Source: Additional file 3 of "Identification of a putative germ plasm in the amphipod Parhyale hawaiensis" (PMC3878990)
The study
The authors work on embryos of the amphipod crustacean Parhyale hawaiensis. They study a distinct patch of cytoplasm at the cortex of the one-cell egg, which they call the RCB (RNA-containing body). They remove it by piercing the egg with a glass needle and squeezing gently, then test what it does in development.

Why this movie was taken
It compares two embryos from the eight-cell stage (four large macromeres, four smaller micromeres) through the period of the fourth mitotic division. Left (A, Control): a similar amount of cytoplasm was removed about 100 µm from the RCB. Right (B, RCB-ablated): the RCB was removed. Both are vegetal views. Earlier lineage work showed that one micromere, called g, gives rise to the germ line; the letter g marks a micromere in each panel at the start. No fluorescent marker: grey images of live embryos lit with incident cold light, at 25°C. Clock in hours:minutes, 00:00 to 01:13, about 1 min per frame. No scale bar in the frames shown.

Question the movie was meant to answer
Does removing the RCB change when and how the individual cells divide, including the one marked g?

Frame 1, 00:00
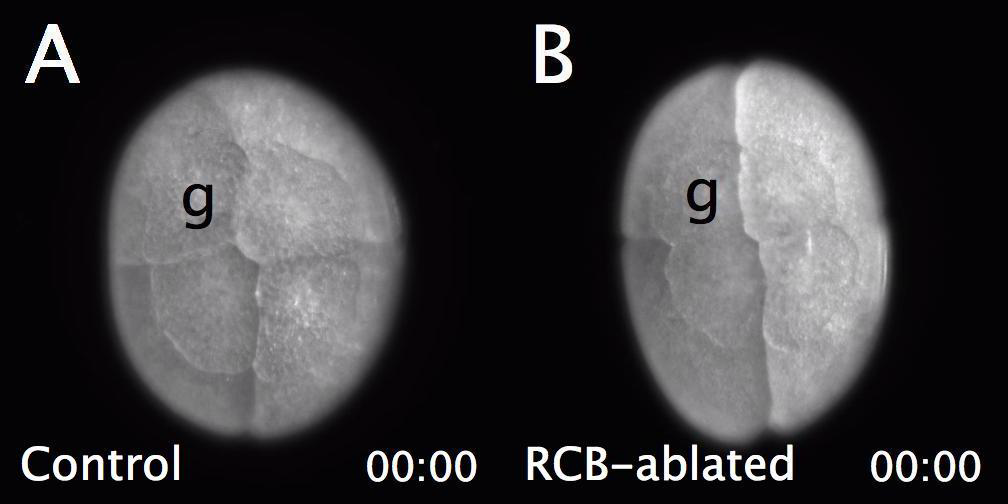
This early amphipod embryo partitions its yolky egg completely, with founder cells already committed to different lineages. In *Parhyale*, lineage tracing from other work assigns each eight-cell blastomere a largely predictable fate, and micromere g founds the germ line. The third cleavage is unequal, so each quadrant consists of a large macromere and its smaller micromere sister. At this stage division timing probably runs mainly on maternal products, so a localized maternal store such as the RCB could influence both fate and the cell cycle. Taking a similar volume of cytoplasm from elsewhere in the control egg separates loss of the RCB from loss of cytoplasm or wounding.

Both embryos are now between the third and fourth divisions. In each, four micromeres meet near the vegetal centre, with macromeres extending outward around them, and no micromere shows a furrow across its surface. The RCB-ablated embryo has therefore completed three rounds of cleavage and still made micromeres, including one in the g position, so the RCB is not needed for the unequal third cleavage here. Its left and right halves are separated by a long, prominent cleft, and its outline is narrower, which may be individual variation or orientation. Position alone does not show that its g cell retains germline identity.

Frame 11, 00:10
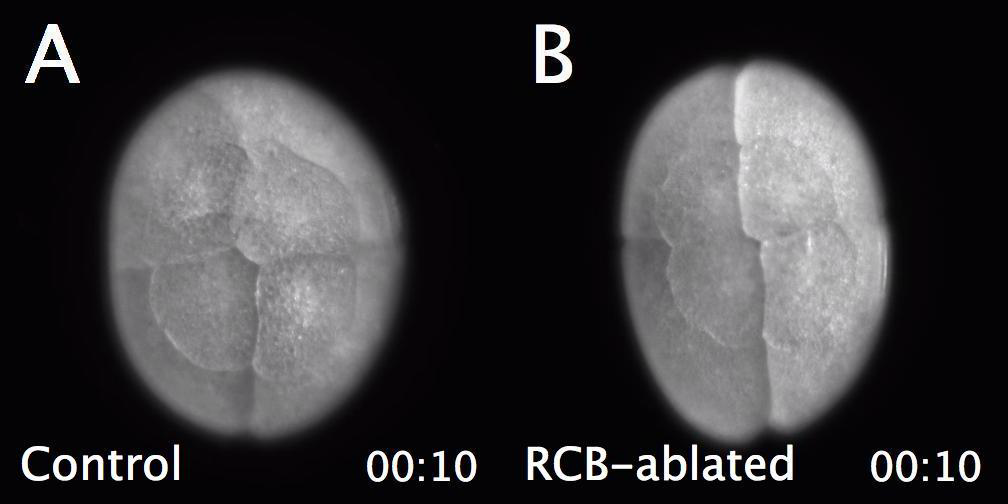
Both embryos remain at the eight-cell stage: no blastomere has begun to cleave in these ten minutes, so neither shows a head start into the fourth division. The micromeres are probably in interphase or early mitosis, with DNA replication or spindle assembly hidden inside opaque, yolky cytoplasm; only furrowing would be obvious at the surface.

One or two micromeres in each embryo sharpen their border with the macromeres, while the rest, including both g cells, hold theirs unchanged. This may be an early local rise in cortical tension, but it is too small and too patchy to read as preparation for division.

With its label gone, the control g cell shows a pale, granular patch, probably yolk-poor cytoplasm around the nucleus or spindle, like that in its diagonal neighbour. The patch may have been there already, behind the letter. The g cell of the RCB-ablated embryo looks more uniform, but it lies on the dimmer side, so this is not yet evidence of a cell-cycle difference.

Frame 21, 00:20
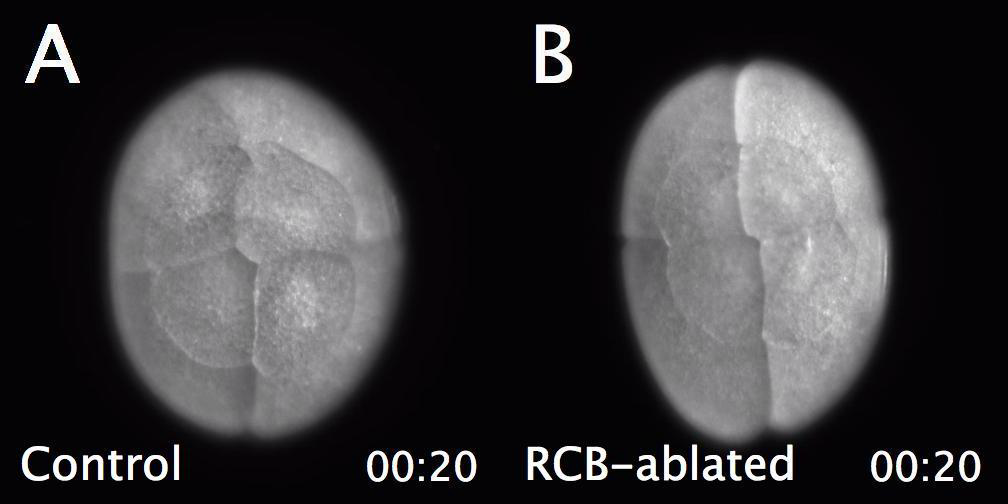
Both embryos are still at the eight-cell stage twenty minutes in, with no furrow across any micromere. Cytoplasm inside the micromeres is, however, reorganising. In the control, the two micromeres that looked more even earlier now have clearer pale, granular centres: the patch beside g gathers into a broader, brighter zone, and a fainter one emerges in the other cell. The g cell and its diagonal neighbour keep theirs. Microtubule asters around the nucleus or early spindle probably draw in yolk-poor cytoplasm and exclude yolk, although nuclei and microtubules are not visible here.

Similar but weaker pale areas appear in the RCB-ablated embryo, including one in its g cell close to the cleft, so this internal preparation does not obviously depend on the RCB. Uneven lighting prevents a fair comparison of the two g cells.

The micromere–macromere borders mostly stay as they were. One in the ablated embryo fades and one beside control g keeps sharpening, so neither embryo shows a concerted change in cortical tension yet; both g cells still have faint, flattened outer borders.

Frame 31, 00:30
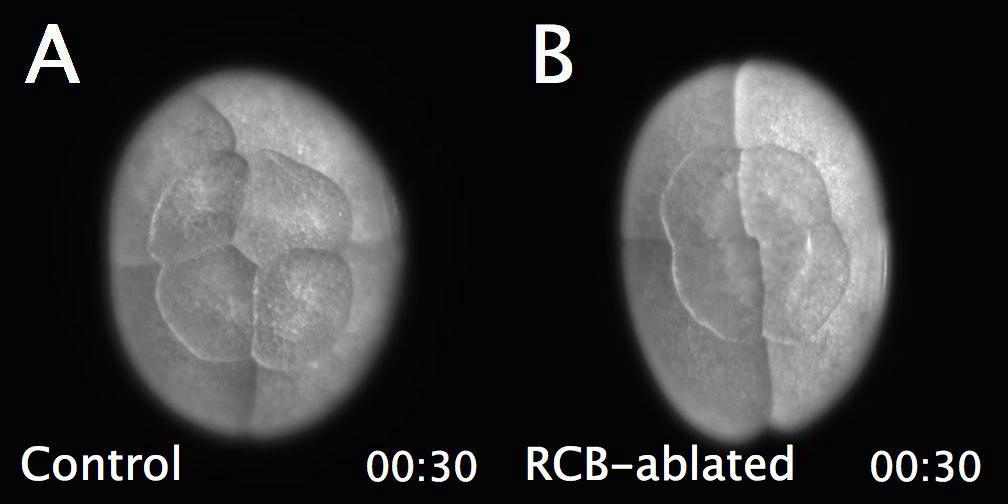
The micromeres are rounding up in both embryos, perhaps as they enter mitosis: cortical actomyosin would stiffen and neighbours loosen their contacts, making space for the spindle. Outer borders that were flattened and faint at 00:20 become convex and sharply outlined, mostly from about 00:25 to 00:28. Control g, which had nearly merged with its macromere, regains a distinct edge and is still sharpening at 00:30, and the adjoining macromere border also deepens. Rising cortical tension across the whole micromere group is the likeliest cause.

The RCB-ablated embryo rounds within a few minutes of the control, giving no sign that this step needs the RCB, although the two clocks may have been aligned by stage.

Inside the cells, the two embryos begin to differ at g. The pale zone of the ablated g cell roughly doubles in length alongside the cleft between 00:20 and 00:30, as zones in its neighbours also lengthen, whereas that of control g stays about the same length. In the control, the cells around g lengthen theirs, and in g's diagonal neighbour the zone begins to resolve into two parts. Separating spindle poles or asters would explain this, with control g at an earlier stage, but chromosomes are not visible. No micromere shows a definite cleavage furrow.

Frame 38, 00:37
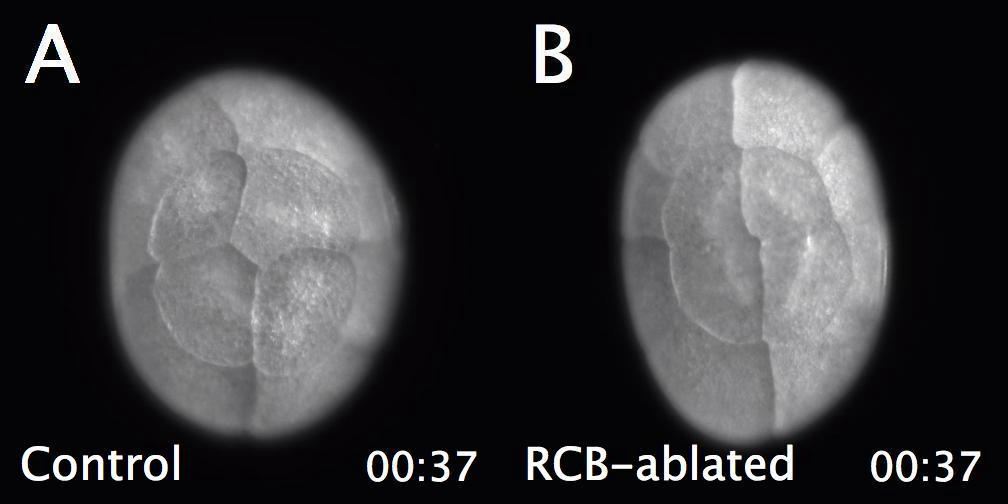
The macromeres are starting the fourth division before the micromeres. In the RCB-ablated embryo, two neighbouring macromeres on either side of the long cleft, one of them just outside g, cut in from the embryo's margin. Faint indentations around 00:34–00:35 become distinct furrows reaching toward the micromeres by 00:37, as contractile rings probably constrict between separated chromosome sets. The near-simultaneous furrows suggest a shared cell-cycle clock, and show that macromere cleavage can begin without the RCB.

Control macromeres show only subtler changes at the margin, including a new pale bulge and edge beside g's diagonal neighbour. This may be an early furrow largely out of view, so I would not call the control as a whole delayed. The macromere outside control g shows no furrow.

The micromeres, including both g cells, remain undivided. In the ablated g cell the pale zone is now a long band, as in its neighbours, consistent with a growing spindle or separating asters. Control g is the exception among the control micromeres, its pale patch still compact.

Most outer borders flatten again in both embryos, control g's least so far. The rounding was therefore transient, and since control g rounded too without lengthening its pale zone, it is weak evidence of mitotic entry.

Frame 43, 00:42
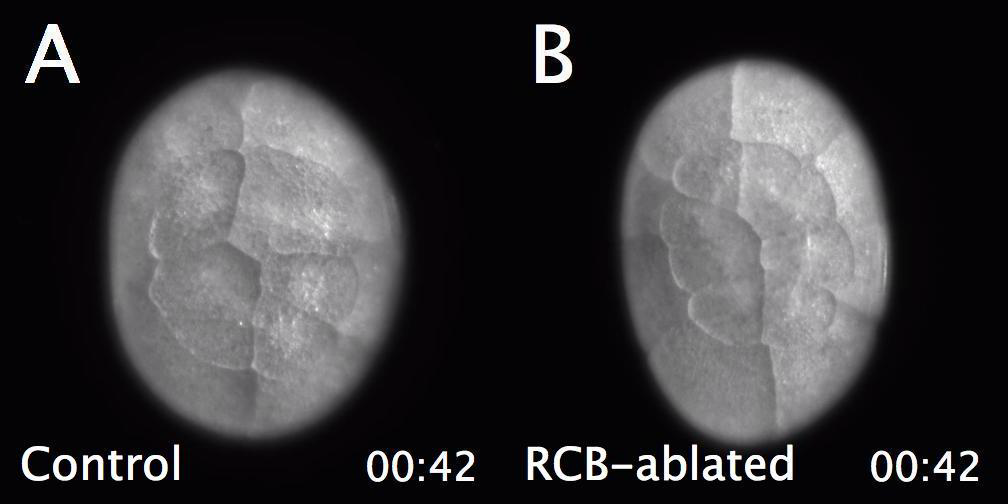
The micromeres now enter cytokinesis, a few minutes behind the first macromere furrows, and in the RCB-ablated embryo g leads. Its outer border starts to pinch at 00:38–00:39, the first of the four; its dimmer-side partner and the brighter-side cell across the cleft follow at about 00:40–00:41, and the last brighter-side cell notches by 00:42. Furrows advance inward from the macromere-facing borders, and g's has reached the central cleft by 00:42, probably as an actomyosin ring constricts. They cut across the lengthened pale zones, supporting the idea that these contained spindles or asters.

In the control, g's diagonal neighbour splits its pale cytoplasm into two clusters from about 00:39 with a furrow between them, and the next cell shows a fainter line by 00:42. A control macromere beside the first cell also cuts in. Control g, which has stayed in place since it was labelled, shows no furrow and still holds a single round pale patch; the fourth cell is undivided too.

All four ablated micromeres are therefore dividing without the RCB, within about five minutes of one another, whereas control g lags its neighbours. A shallow furrow could hide from this angle, but the single patch in control g argues against one.

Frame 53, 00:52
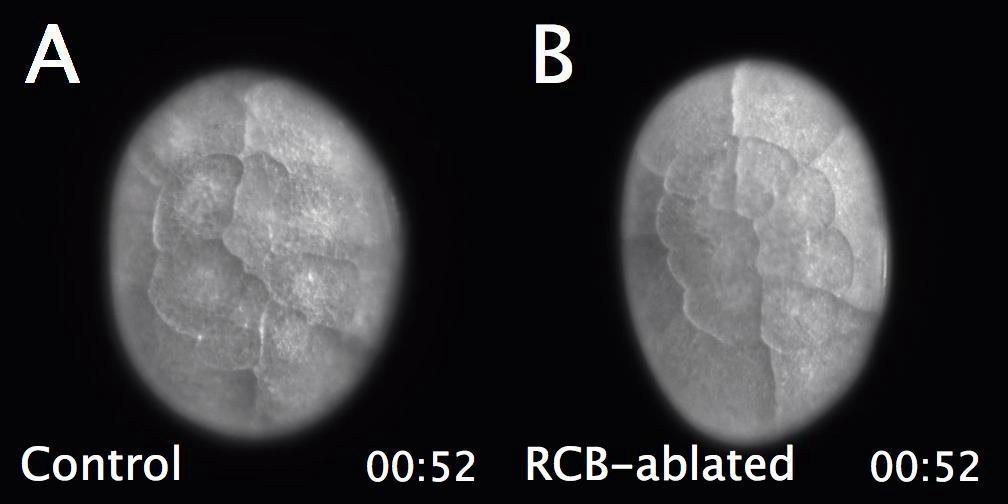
The two embryos now differ in how far their micromeres have progressed. In the RCB-ablated embryo, the daughters, including g's, are spreading and pressing together as they probably leave mitosis and cortical tension falls. A boundary now separates the brighter-side pair farther along the cleft, while on the dimmer side the internal borders fade but the scalloped outer margin persists. This fits daughters flattening together better than furrow regression.

The control is more staggered. The micromere with the fainter line notches at its outer border from about 00:45 and is deeply indented by 00:49, and a third gains a short internal edge and a dent in its outer border from about 00:49–00:50, probably early cleavage. The g cell alone stays undivided, its pale cytoplasm gathering into a rounder, radiating centre, perhaps around an aster or nucleus. The macromere outside g cuts in from the margin from about 00:47, some ten minutes after the first control macromere edge appeared.

In the ablated embryo g cleaved first among the micromeres; in the control it is last. The RCB may therefore normally hold back g's division, and perhaps that of the macromere outside it, though this is one embryo per treatment.

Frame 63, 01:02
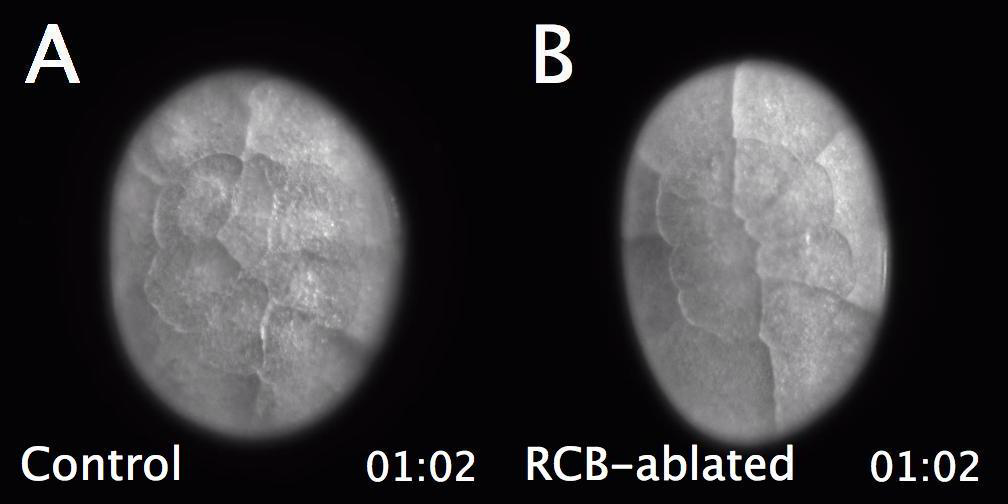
The control micromeres are still working through the fourth division, while those of the RCB-ablated embryo look largely finished. In the control, the third micromere to cleave extends its short internal edge into a long, beaded boundary between about 00:55 and 01:00, so its furrow has probably cut through and membrane is being laid down between the daughters.

The lagging g cell is changing too. Its pale cytoplasm opens into a ring or crescent around a darker core, and its outer border now dents, leaving a lobe beside the rounded part. This is probably the start of its furrow, making it late rather than arrested, although a complete boundary is not visible.

In the ablated embryo, small bulges along the cleft smooth out and a diagonal boundary becomes clear within the brighter-side pair next to g's daughters. That supports flattening of separate daughters over furrow regression there. Its g daughters have now been separate for about twenty minutes, while control g is still one cell.

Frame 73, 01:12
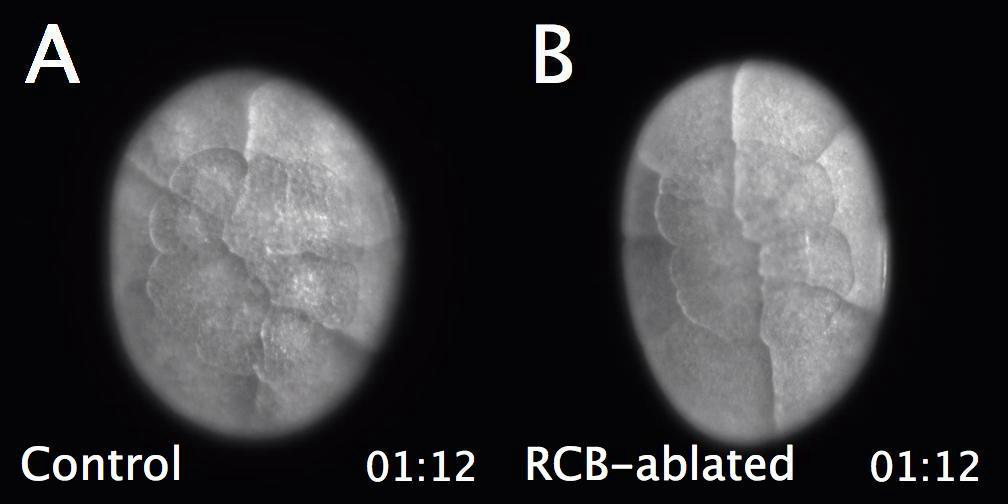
The control g cell now completes the visible part of cytokinesis, so every control micromere has cleaved. Its outer dent persists for several minutes; then, mostly between 01:09 and 01:12, a diagonal furrow sweeps through to the central junction. Two rounded daughters of similar exposed size result, each with pale, probably yolk-poor cytoplasm, as expected if the spindle had separated two sets of chromosomes. The furrow lines up with a deepening macromere boundary at the margin. The cell was therefore late, not arrested, roughly half an hour behind both the first control micromere furrow and the g cell of the RCB-ablated embryo.

In the control's third micromere to cleave, the beaded boundary thins into a finer, straighter line, probably as the daughters press together. The RCB-ablated embryo starts no new furrow, and some internal boundaries fade as its daughters flatten.

The four ablated micromeres furrowed within about five minutes, g first, so the RCB may normally slow g's cell cycle. Individual variation remains possible with one embryo per treatment.

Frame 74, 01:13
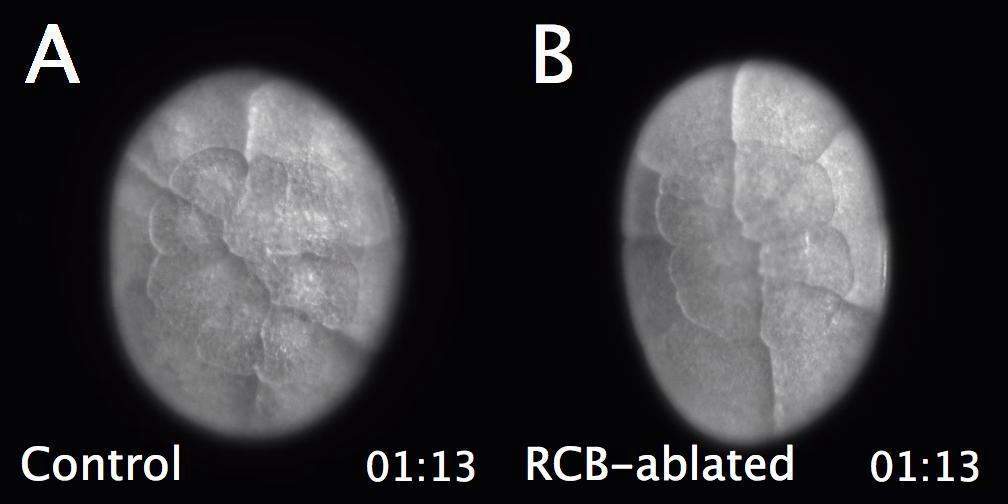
Neither embryo visibly changes in this last minute, so the movie ends with the micromeres' fourth division apparently finished at the surface in both. The two daughters of control g stay rounded on either side of their diagonal furrow, with pale cytoplasm still centred in each. The furrow is holding so far, though one minute is too short to rule out later regression. The RCB-ablated embryo's flattened daughters keep their borders and start no new cleavage.

Micromeres can therefore divide without the RCB; what differs is their timing, nearly synchronous after ablation but staggered in the control, with g moving from last to first. A late germline precursor is known elsewhere: in the water flea *Bythotrephes*, the putative germ cell divides after its neighbours (PMC3930293). Local maternal products can also time single *Parhyale* cells: knocking down one localised RNA delayed one blastomere of the four-cell embryo by about 30 minutes (PMC3572164). A maternal RCB component could likewise be slowing g here. Testing that would need g followed in several embryos per treatment, plus unpunctured embryos to exclude a delay caused by the control surgery.

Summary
The *Parhyale* embryo divides its yolky egg completely, giving eight founder cells with mostly distinct fates, while its genome is still silent (PMC3572164). From 00:00 to 00:37, no micromere in either embryo cleaved. Pale cytoplasm gathered inside them, probably as asters excluded yolk, and their borders rounded near 00:30, then partly flattened. By 00:37 the pale zone had lengthened in the ablated g cell and its neighbours, but not in control g.

In the RCB-ablated embryo, two macromeres furrowed first (00:34–00:37), one of them outside g. The g cell was then the first micromere to pinch, at 00:38–00:39; all four were cleaving by about 00:42, and their daughters flattened together.

The control micromeres were staggered. Two began cleaving between 00:39 and 00:42, the fainter one notching deeply from 00:45 to 00:49. A third started near 00:50 and formed a full boundary by 01:00. The g cell, which stays where it was labelled, dented near 01:00 and cleaved through at 01:09–01:12. Both embryos ended with no undivided micromere apparent at the surface.

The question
Yes for timing, in this pair. Without the RCB, g cleaves some 30 minutes earlier and moves from last to first among the micromeres. The RCB is not needed for cleavage, and may normally delay g. The effect may not be limited to g: another control micromere lagged, less severely, and so did the macromere outside g. How g divides looks alike: in both embryos the furrow runs inward from the macromere side and leaves two daughters of similar exposed size. A second control, in another movie of this study, also appears to have one micromere dividing well after the others, though it is unlabelled and seen from the side. One pair, clocks perhaps aligned by stage, and hidden nuclei leave individual variation possible; germline fate was not tested.

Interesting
1. The macromere outside g furrowed at about 00:35 in the ablated embryo, among the first, but at about 00:47 in the control, ten minutes after the first control macromere edge. Germ line and visceral mesoderm share a four-cell precursor (PMC3572164), so if this macromere is g's sister, the RCB may slow both, and g more. Lineage dye with a live histone marker would test this.

2. Control g rounded with its neighbours near 00:30, yet its pale patch stayed compact and it divided about 40 minutes later. Rounding may follow an embryo-wide contractile cycle, with g held before spindle elongation. At 01:02 the patch had become a ring or crescent around a darker core, either nucleus or spindle. Imaging labelled chromatin and microtubules, plus S-phase labelling, would show which phase is extended.

3. The daughters of control g were still rounded at 01:13, whereas the ablated embryo's daughters had flattened. This may simply reflect recent division, which I favour, or a cortex differing in the germline. Following g daughters for equal times after furrowing, with live actin or myosin markers, would separate these.

